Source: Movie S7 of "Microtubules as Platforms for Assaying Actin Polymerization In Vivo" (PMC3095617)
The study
The authors fuse candidate actin-nucleating proteins to a microtubule-binding domain (MBD, from human MAP4), express them in cultured cells, and test what happens to actin on microtubules. The movie uses MBD-VVCA, which carries the VVCA region of mouse N-WASP, an activator of the actin-nucleating Arp2/3 complex.

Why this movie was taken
It is part of the work on timing, following the construct and actin together on individual microtubules that change length. Live B16-F1 mouse melanoma cell co-expressing EGFP-MBD-VVCA and mCherry-actin. Two grey-scale panels show the same region: left, MBD-VVCA (where the construct is bound); right, actin. The arrowhead, at matching positions in both panels, marks the tip of one MBD-VVCA-labelled microtubule (from the legend of Figure 4A, which appears to show the same movie). One frame every 10 s, 20 frames; the printed clock ends at 190 s (no number is visible in the first frame). Scale bar 2 µm. Imaging was probably widefield epifluorescence; this is not stated for this movie.

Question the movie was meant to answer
How do the actin and MBD-VVCA signals at a microtubule tip relate in place and time as the microtubule changes length?

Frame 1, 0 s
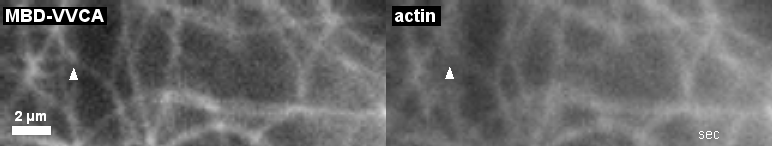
In this melanoma cell, microtubules have been turned into scaffolds for actin assembly. They normally lengthen and shorten at their plus ends by adding and losing tubulin, while Arp2/3-driven actin branching takes place mainly at membranes, where N-WASP family proteins activate it. Here the MAP4 domain holds N-WASP's VVCA along the microtubule lattice: the two V motifs bind actin monomers, and the C and A segments bind and activate Arp2/3, which then starts new filaments as branches on existing ones.

The coupling is already established when filming begins. MBD-VVCA outlines a network of curved, crossing microtubules, with thicker strands that are probably bundles, and mCherry-actin traces much of the same network, though more faintly over a diffuse background that probably includes unassembled actin. The signal alone cannot separate filaments from monomers held by the V motifs.

The marked microtubule descends from a junction and its MBD-VVCA signal fades just short of the arrowhead; actin there is weak, so its exact end is hard to place. One frame cannot show whether this tip is growing, shrinking or paused. As its length changes, the test is whether actin appears and disappears together with the construct, or lags behind it.

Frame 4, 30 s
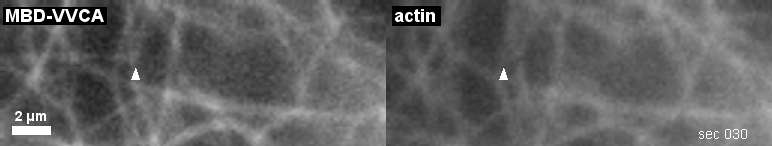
The marked microtubule is growing. Its plus end probably adds tubulin, and MBD-VVCA binds the new lattice soon after it forms. The tip barely advances in the first 10 s, then crosses the gap toward the neighbouring steep tracks. By the arrowhead it covers about 3 µm in 30 s, about 2 µm of that in the last 10 s, or roughly 12 µm/min, close to the 13 µm/min average measured in another cell line (U2OS, PMC3404095). By 30 s a faint MBD-VVCA strand runs nearly level across most of the gap, while the short segment below the junction stays put, which favours elongation over sliding, although focus changes could contribute. A second strand slants away below it and is a different track.

The actin arrowhead follows but ends about 0.9 µm short at 30 s, and actin on the new level segment barely exceeds background; the actin line that stands out in the gap belongs to the slanting track. A lag of about one frame would fit, but weak signal could also explain it.

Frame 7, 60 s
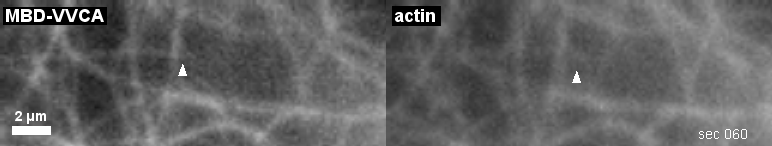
The marked microtubule is still growing but slows in the crowded region ahead. By its MBD-VVCA arrowhead, the tip gains about 1.6 µm by 40 s, passing the first steep track without slowing, then only about 0.4–0.5 µm per 10 s, or roughly 3 µm/min, as it meets and passes the second. Its new lattice lies nearly level between the two tracks, while the slanting strand from the same junction stays separate below it. Contact with the second track may hinder tubulin addition, but the easy first crossing weakens that idea, and growth rates also vary by themselves.

Actin now appears on the lattice that was bare at 30 s: by 40 s it lines the level segment up to about the first steep track, and by 50–60 s it continues faintly toward the second. Lattice-bound VVCA therefore probably gathers actin within about 10–20 s of the lattice forming. No distinct actin end stands out near the tip. The actin arrowhead is about 0.15–0.3 µm behind at 40–50 s and about 0.4 µm ahead at 60 s; this reversal probably reflects placement on weak signal, so it does not show actin leading.

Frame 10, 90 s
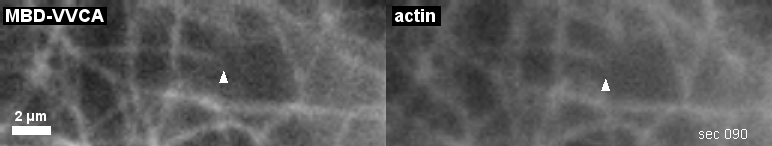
The marked microtubule is still growing. Having passed the steep track, its plus end extends into the emptier cytoplasm beyond, and a faint MBD-VVCA strand lengthens there, curving gently, while its older level part holds its place. The arrowhead, just beside the strand's end, advances about 0.9 and 1.0 µm in the first two 10 s steps (near 6 µm/min), then only about 0.3 µm by 90 s. The faster growth after the crossing fits the idea of hindrance, but the new slowing has no visible obstacle, so variable tubulin addition, or error in placing a dim end, may explain both.

Actin strengthens along the same new segment by 80–90 s, reaching close to the end of the MBD-VVCA strand, with no clear delay beyond about one frame. Some faint actin already lay beside the steep track before the tip arrived, so this first stretch is weaker evidence than the actin that gathered in the gap earlier. The actin arrowhead ends only about 0.2 µm behind along the path, too little to establish a lag. Monomer binding or branched filaments could each give this signal.

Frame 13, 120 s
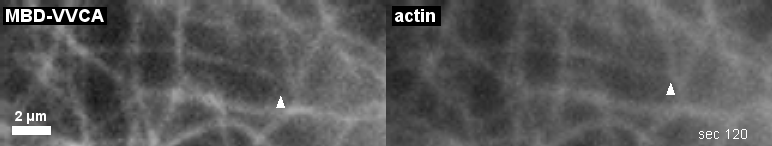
The marked microtubule keeps growing, now quite steadily, and its plus end crosses most of the open cytoplasm toward the curved track beyond. By its MBD-VVCA arrowhead, the tip gains about 1.2 µm in each of the first two 10 s steps and 0.9 µm in the last, roughly 6.5 µm/min overall. The slowing noted at 90 s was therefore brief, or a placement error. The visible MBD-VVCA strand stops about 1 µm short of the arrowhead at 100–110 s and reaches nearly to it by 120 s, so the construct probably builds up to a visible level within about 10 s of lattice assembly, although the dimmest end may simply be hidden.

Actin becomes a clearer thin line along the earlier part of this segment by 110–120 s, supporting recruitment by lattice-bound VVCA. Toward the tip it falls to about half that strength; MBD-VVCA also dims there, so this fading alone does not show delayed actin build-up. The two arrowheads advance similarly; their 0.7 µm mismatch at 120 s is mostly sideways, so it reflects uncertain placement and does not establish a lag or lead.

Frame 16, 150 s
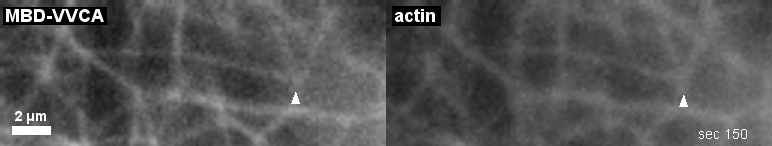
The marked microtubule's growth slows and seems to stall as its plus end reaches the far side of the open cytoplasm, where other labelled tracks converge. Its MBD-VVCA arrowhead moves only about 0.5 µm in each of the first two 10 s steps, partly sideways, then stays put from 140 to 150 s. Net tubulin addition has probably almost stopped. Contact with the crossing tracks could hinder it, as suggested at the first crossing, but a spontaneous pause, or growth hidden in the overlapping signal, is also possible.

The strand behind the tip persists as a continuous thin line, so the new lattice is stable and still carries the construct. Actin now follows most of this segment to near the tip, and its arrowhead stops in the same step, about 0.2 µm away. Recruitment thus reaches close to the end, but a stationary tip cannot distinguish simultaneous assembly from a short lag that has caught up.

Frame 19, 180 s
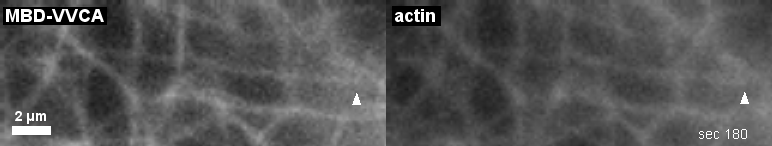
The marked microtubule resumes growing after a brief pause, so the stall at 150 s was temporary and the converging tracks were not a lasting barrier. Its MBD-VVCA arrowhead gains about 0.6 µm by 160 s and 2.6 µm by 170 s, then stays put to 180 s. Overall this is about 6 µm/min, near the earlier rate. The large step could be a burst of tubulin addition, or partly catch-up in marking a dim end. A faint MBD-VVCA strand now continues past the former stopping place while the older segment persists, again favouring elongation with rapid loading of the construct.

Actin extends with it. It is absent beyond the converging tracks at 160 s, but by 170 s a faint line covers about the first 1.5 µm of new lattice, at more than half its strength on the older segment, and it persists at 180 s. Farther on, other labelled tracks obscure both signals. Its arrowhead makes the same large advance, trails by about 0.3–0.4 µm at 160–170 s, and is level by 180 s. A lag of up to about one frame would fit, but so would placement error; a longer delay looks unlikely.

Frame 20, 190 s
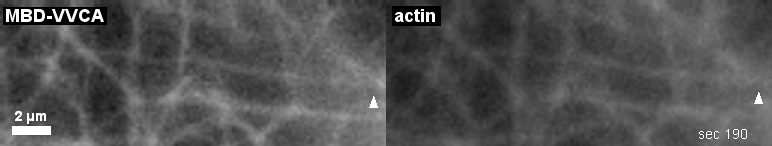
The marked microtubule is probably still growing as the movie ends. Its MBD-VVCA arrowhead advances about 0.9 µm in this last 10 s, or 5–6 µm/min, so the halt at 170–180 s was brief or a marking error. The newest segment is barely distinguishable from the surrounding haze, so the arrowhead is the main evidence for this final step.

Actin's arrowhead moves about 0.7 µm and ends within about 0.2 µm, mostly sideways. Actin itself forms no distinct end there, though it still lines this microtubule behind the tip, including a faint line past the converging tracks.

Summing the steps, this tip advances roughly 16 µm in 190 s, about 5 µm/min with pauses. New lattice gains visible MBD-VVCA within about one frame. On most of the new stretches that can be read clearly, actin rises in the same frame as the construct or about 10–15 s later, consistent with VVCA recruiting actin locally and quickly. A lag under 10 s remains possible. This tip never clearly shrinks, so the movie does not test how quickly actin leaves when the lattice disassembles.

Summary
In this melanoma cell, the MAP4 domain holds N-WASP's VVCA on microtubules, where the V motifs bind actin monomers and CA activates Arp2/3. Construct and actin already share much of the network at 0 s. The marked plus end probably grows by adding tubulin: an older segment stays in place while a new MBD-VVCA strand extends beyond it, level at first and then curving gently.

By the arrowheads, the tip advances quickly to 40 s, slows at the second steep track by 60 s, and grows at about 6 µm/min through most of the open cytoplasm until 120 s. It stalls at 140–150 s, resumes by 170 s, and is probably still growing at 190 s, for roughly 16 µm in total. Actin gathers on the first new lattice by 40 s, lines the later segment to near the tip by 150 s, and reaches past the converging tracks by 170 s. Lattice-bound VVCA therefore probably gathers actin locally. This signal alone cannot separate monomers from filaments, but the companion controls favour Arp2/3-dependent assembly: actin shows no match to microtubules carrying MBD alone and only a weak one with MBD-VV, which keeps the monomer-binding motifs but lacks CA.

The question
The movie answers it largely for growth. MBD-VVCA and actin occupy the same new track as the microtubule lengthens. The construct becomes visible within about one frame of growth, and actin rises in the same frame or about 10–15 s later on most stretches that can be read clearly. The median delay is about 5 s, less than the 10 s frame interval.

At the tip itself a lag under 10 s is unresolved. The two arrowheads stay close, but actin's is behind at 30 s and ahead at 60 s, and the mismatch at 120 s is mostly sideways. Neither exact synchrony nor a short lag is established. The tip never clearly shortens here. In the companion movie of a shrinking microtubule, actin retreats with the MBD-VVCA signal, with no clear actin track left behind.

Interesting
First, the microtubule grows past several labelled tracks. It crosses the first steep one without slowing and slows or pauses near only some others. Actin-coated neighbours may hinder growth without blocking it. Confidence is low, because pauses also arise spontaneously. Many crossings could be compared with those of an MBD-only control, using a plus-end marker.

Second, no clear shrinkage occurs in 190 s. The MAP4 domain might suppress catastrophe, as MAP4 stabilises microtubules (PMC10232483), or the actin coat might help. Shrinkage is not abolished, because the companion microtubule with the same construct shortens by about 4 µm in 230 s. One growing microtubule makes this very tentative. Catastrophe rates could be measured at several expression levels, with MBD alone, and with Arp2/3 inhibited.

Third, another strand slanting from the starting junction becomes straighter and stands out more strongly between 60 and 150 s, by about a third in MBD-VVCA and about half in actin, while a reference bundle weakens. Most of this gain remains at 190 s. Microtubules may be bundling and concentrating VVCA and actin, but focus is a strong alternative. Confidence is low to moderate. Z-stacks with labelled tubulin could test this, and a filament-specific probe could show whether the actin is polymerised.

